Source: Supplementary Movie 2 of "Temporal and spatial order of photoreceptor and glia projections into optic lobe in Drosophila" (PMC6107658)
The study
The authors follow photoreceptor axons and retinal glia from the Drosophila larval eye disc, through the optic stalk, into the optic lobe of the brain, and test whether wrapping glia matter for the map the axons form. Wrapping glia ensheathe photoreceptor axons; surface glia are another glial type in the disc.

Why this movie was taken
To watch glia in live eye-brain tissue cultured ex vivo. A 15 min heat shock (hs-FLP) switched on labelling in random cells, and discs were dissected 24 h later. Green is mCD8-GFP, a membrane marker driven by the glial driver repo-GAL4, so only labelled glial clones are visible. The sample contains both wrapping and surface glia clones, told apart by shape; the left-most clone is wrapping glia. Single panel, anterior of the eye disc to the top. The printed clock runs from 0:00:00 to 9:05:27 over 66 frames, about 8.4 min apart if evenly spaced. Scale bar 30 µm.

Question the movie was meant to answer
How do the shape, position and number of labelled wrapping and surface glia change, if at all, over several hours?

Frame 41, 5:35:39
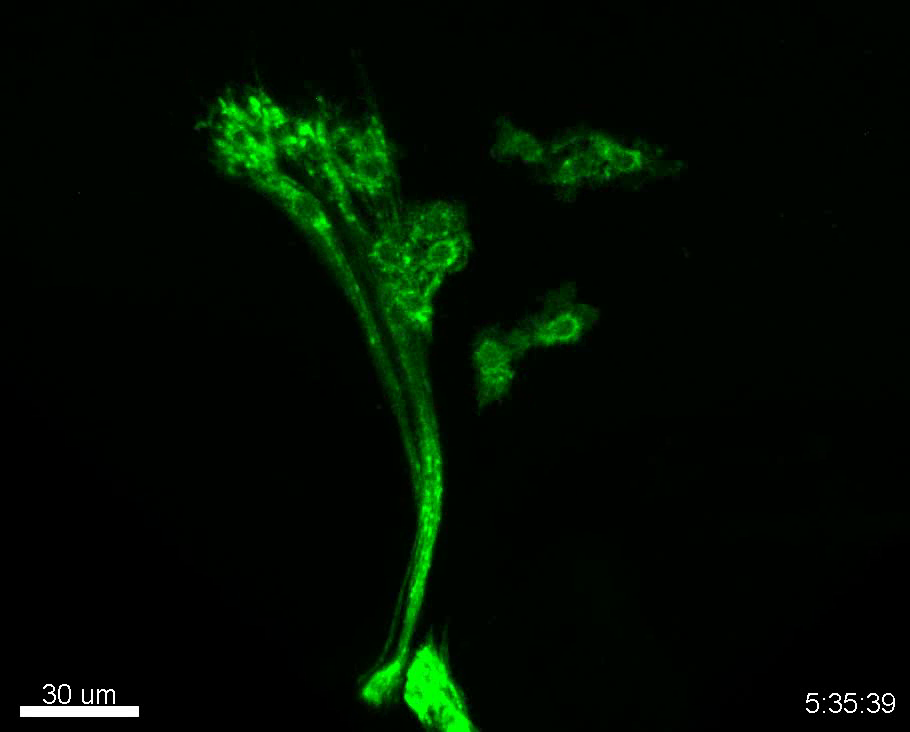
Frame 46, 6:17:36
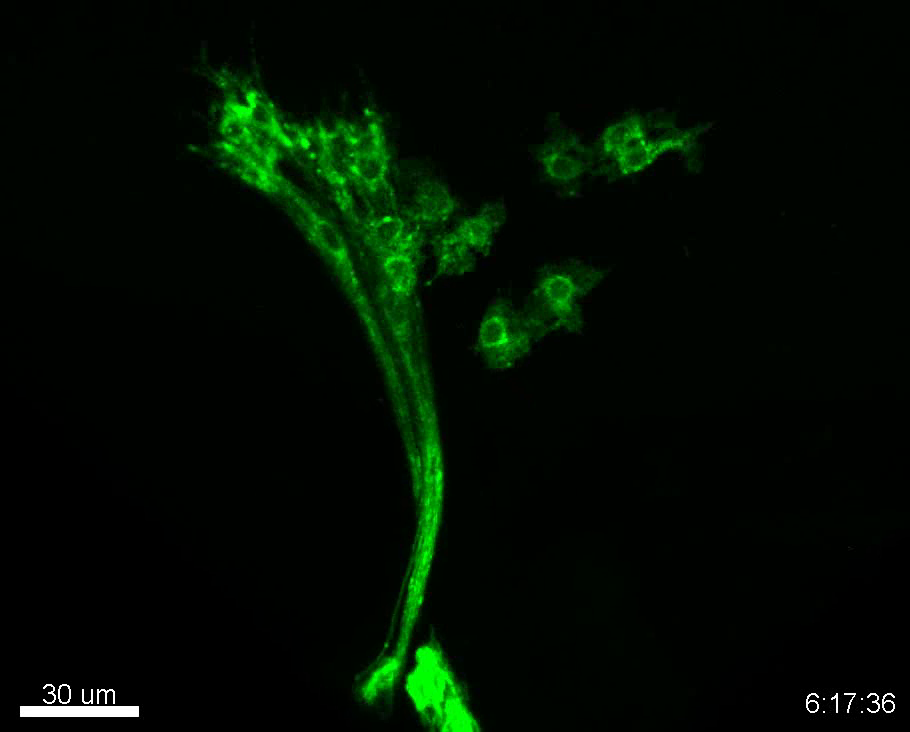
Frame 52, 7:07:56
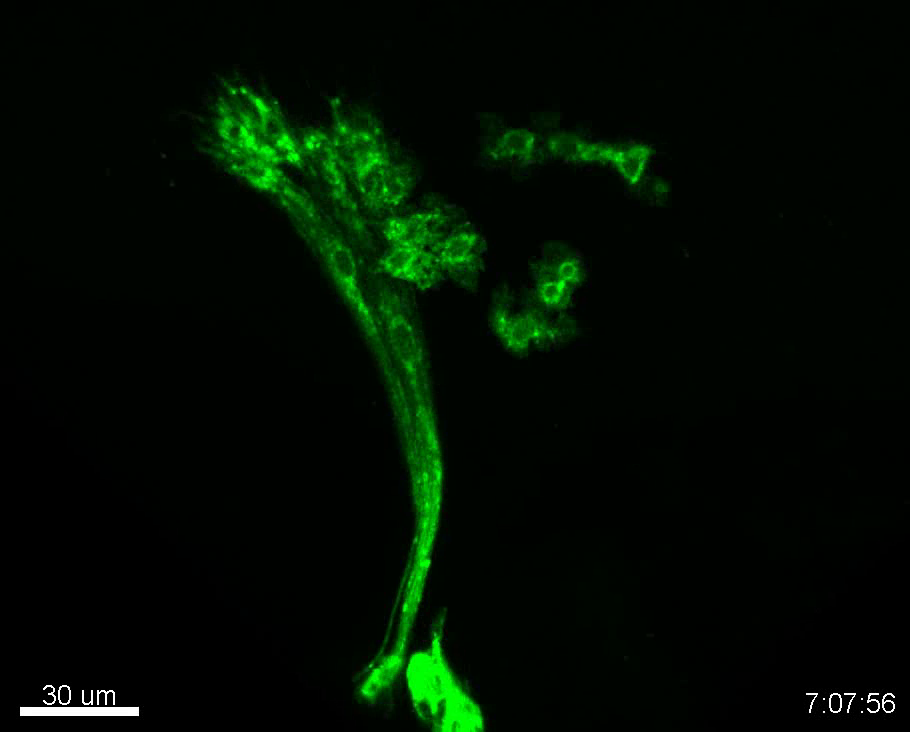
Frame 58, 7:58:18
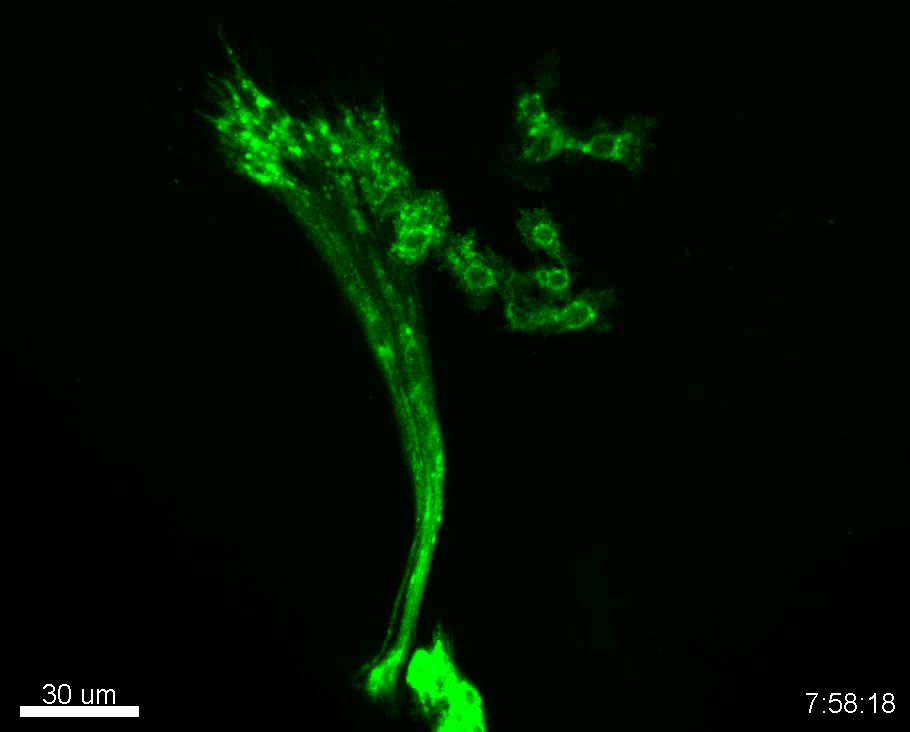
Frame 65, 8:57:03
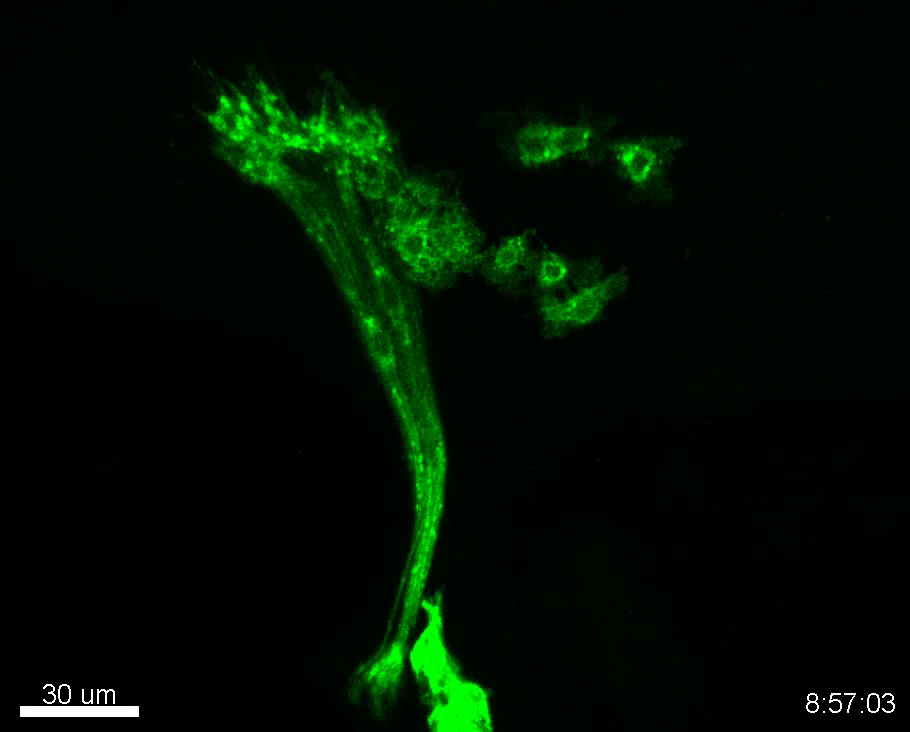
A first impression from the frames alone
A bright membrane cap leads the travelling wrapping-glia nucleus and appears at its other end when the nucleus stalls. Seen: a compact mCD8-GFP spot sits at the posterior, leading end of the nucleus as it enters the bundle (frames 40-41), and again during its long posterior run (about frames 56-60). When the nucleus stalls, the brightest spot is at its anterior end (frames 64-65), and by frame 66 both ends are marked. My notes recorded the travel but not this polarity. Inference: the spot may be perinuclear Golgi/ER or folded membrane near a microtubule-organising site, so its position could predict the direction of travel, as in neuronal nucleokinesis. It could also be membrane squeezed up by a nucleus moving through a narrow sheath. This is one nucleus, and neighbouring strands overlap it.

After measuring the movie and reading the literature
Bright spots flank a travelling glial nucleus
In one glial nucleus sliding along a nerve bundle in a cultured fly eye disc, both ends carry bright membrane patches and the end facing the brain is brighter for most of the trip, including while it pauses or backs up, so the brighter end did not reliably show which way it was moving.

The tests that would settle this could not be run: single z-slices, organelle markers, and more than two nuclei. Supplementary Fig. 5, which shows this experiment, could be read only as a legend.

Wrapping glia send a long process along photoreceptor axons, and their nuclei slide within it. The question was whether a bright membrane cap marks the front of such a nucleus and jumps to the other end when it stalls.

The spot is real. In the left tract a nucleus enters the bundle at frame 40 with a strong mCD8-GFP spot on its posterior side, followed to frame 66 in a straightened kymograph and well above tract fluctuations. Global drift cannot account for the travel.

The proposed link with movement is not supported. The nucleus has bright membrane at both poles in 27 of 27 frames. The posterior peak is brighter in 23 of 23 frames up to 62, through fast runs, a slow phase (2.6 um in 50 min) and a short reversal. The brighter cap leads in 13 of 16 posterior steps but 0 of 3 anterior steps, and the posterior cap is brighter in 7 of 7 slow intervals. A constantly posterior cap would give the same counts. The anterior peak wins in frames 63-66, but this is no stall: the nucleus moves 6.8 um posteriorly over 62-66. On mean profiles that switch is weaker and gone by 65-66.

A second nucleus, faint and seeded by eye, gives mixed counts: the brighter cap leads in 1 of 6 posterior steps but 3 of 4 anterior steps. So no rule holds across the two.

Evidence against my reading: the left nucleus's mean-profile ratio follows velocity one frame later (rho 0.45, p 0.08), though its peak ratio does not (0.23, p 0.56). The test has little power; simulated coupling just reached p 0.04. The two nuclei also move partly together (rho 0.46, p 0.08), so local tract stretch may contribute.

I conclude, at about 60%, that these are ordinary perinuclear and bunched sheath membranes at the tapered ends of a nucleus in a thin process, with a drifting balance. What the membrane is, and why the balance changes, is untested. Delayed pile-up has about 15% and an organelle that leads about 10%.

The source paper already reports the nuclear movement, as did PMC5042436. Figures 4, 5, 6 and 8 do not show the caps. What is left as new is a small, unreported detail in two nuclei of one disc.

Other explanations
1. A polarised organelle (Golgi/MTOC) leads and predicts direction, as in neuronal nucleokinesis (about 10%). FOR: 13/16 posterior steps in the left nucleus; 3/4 anterior steps in the right. AGAINST: 0/3 anterior steps in the left; 1/6 posterior steps in the right; posterior cap dominant in 7/7 slow intervals.
2. Membrane piled up by motion, so the ratio follows velocity with a delay (about 15%). FOR: mean-profile ratio one frame after velocity rho 0.45, p 0.08; highest mean-profile ratios at 40-43. AGAINST: peak ratio rho 0.23, p 0.56; cap persists through 43-49; detrended mean-profile ratio rho 0.30, p 0.33.
3. Crossing strand or another cell overlapping in projection (about 10%). FOR: the elongated posterior streak in 42-54 and puncta along the tract late. AGAINST: both caps travel with the nucleus for about 45 um.
4. Drift, local tract stretch or focus explaining the travel or the switch (about 5%). Global drift is too small. Local stretch may contribute to the small reversal, since the two nuclei move partly together (rho 0.46, p 0.08). Tilt in z could change the poles' relative brightness and cannot be checked.

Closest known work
Nearest: PMC5042436 (opened, passages), ex vivo eye-disc live imaging. Same: wrapping glia nuclei migrate up and down along axons, mostly posteriorly. Differs: nuclear reporters and tracks; no perinuclear membrane polarity in the passages read. Left as new: only that mCD8-GFP is bright at both poles of a travelling nucleus, with unequal and changing balance.
PMC6107658 (opened): same movie, reports the nuclear movement, not the caps.
PMC4289176 (opened, abstract passage only): Golgi positioning before nucleokinesis in cerebellar granule neurons depends on actomyosin; same idea, different cell, organelle markers present.
PMC9179490 (not opened; abstract seen in search): centrosome mostly rearward in migrating Dictyostelium, so a leading position is not universal.
PMC7595039 (not opened; abstract seen in search): retinal basal glia lineage.
Searches for wrapping glia with Golgi, MTOC, dynein or LINC found no direct match.

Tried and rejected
Phase-correlation drift on brush, stalk tip and mid-tract: too small to explain the travel. Lagged cap ratio against velocity, lags -3 to +3: peak-based rho 0.05-0.30, mean-profile rho -0.23 to 0.45; the best lag, +1, has circular-shift p 0.08 and +2 p 0.08, not corrected for trying seven lags. Late-interval rho of -0.88 rests on 8 autocorrelated intervals and peak values, so it is not used as proof. Total cap signal as a test of one organelle moving across: sum varied 178-311, uninformative. Distal-tract texture for local stretch: mostly weak, while the same measure followed the nucleus window well (0.65-0.95). Step counts repeated at 3 and 5 px thresholds, scored at step start, end and average, on peak and mean profiles: left nucleus always 0 anterior steps led (of 2 or 3), right nucleus 1-2 posterior steps led (of 5 or 6). Right-nucleus ratio against velocity: rho 0.20, p 0.44.

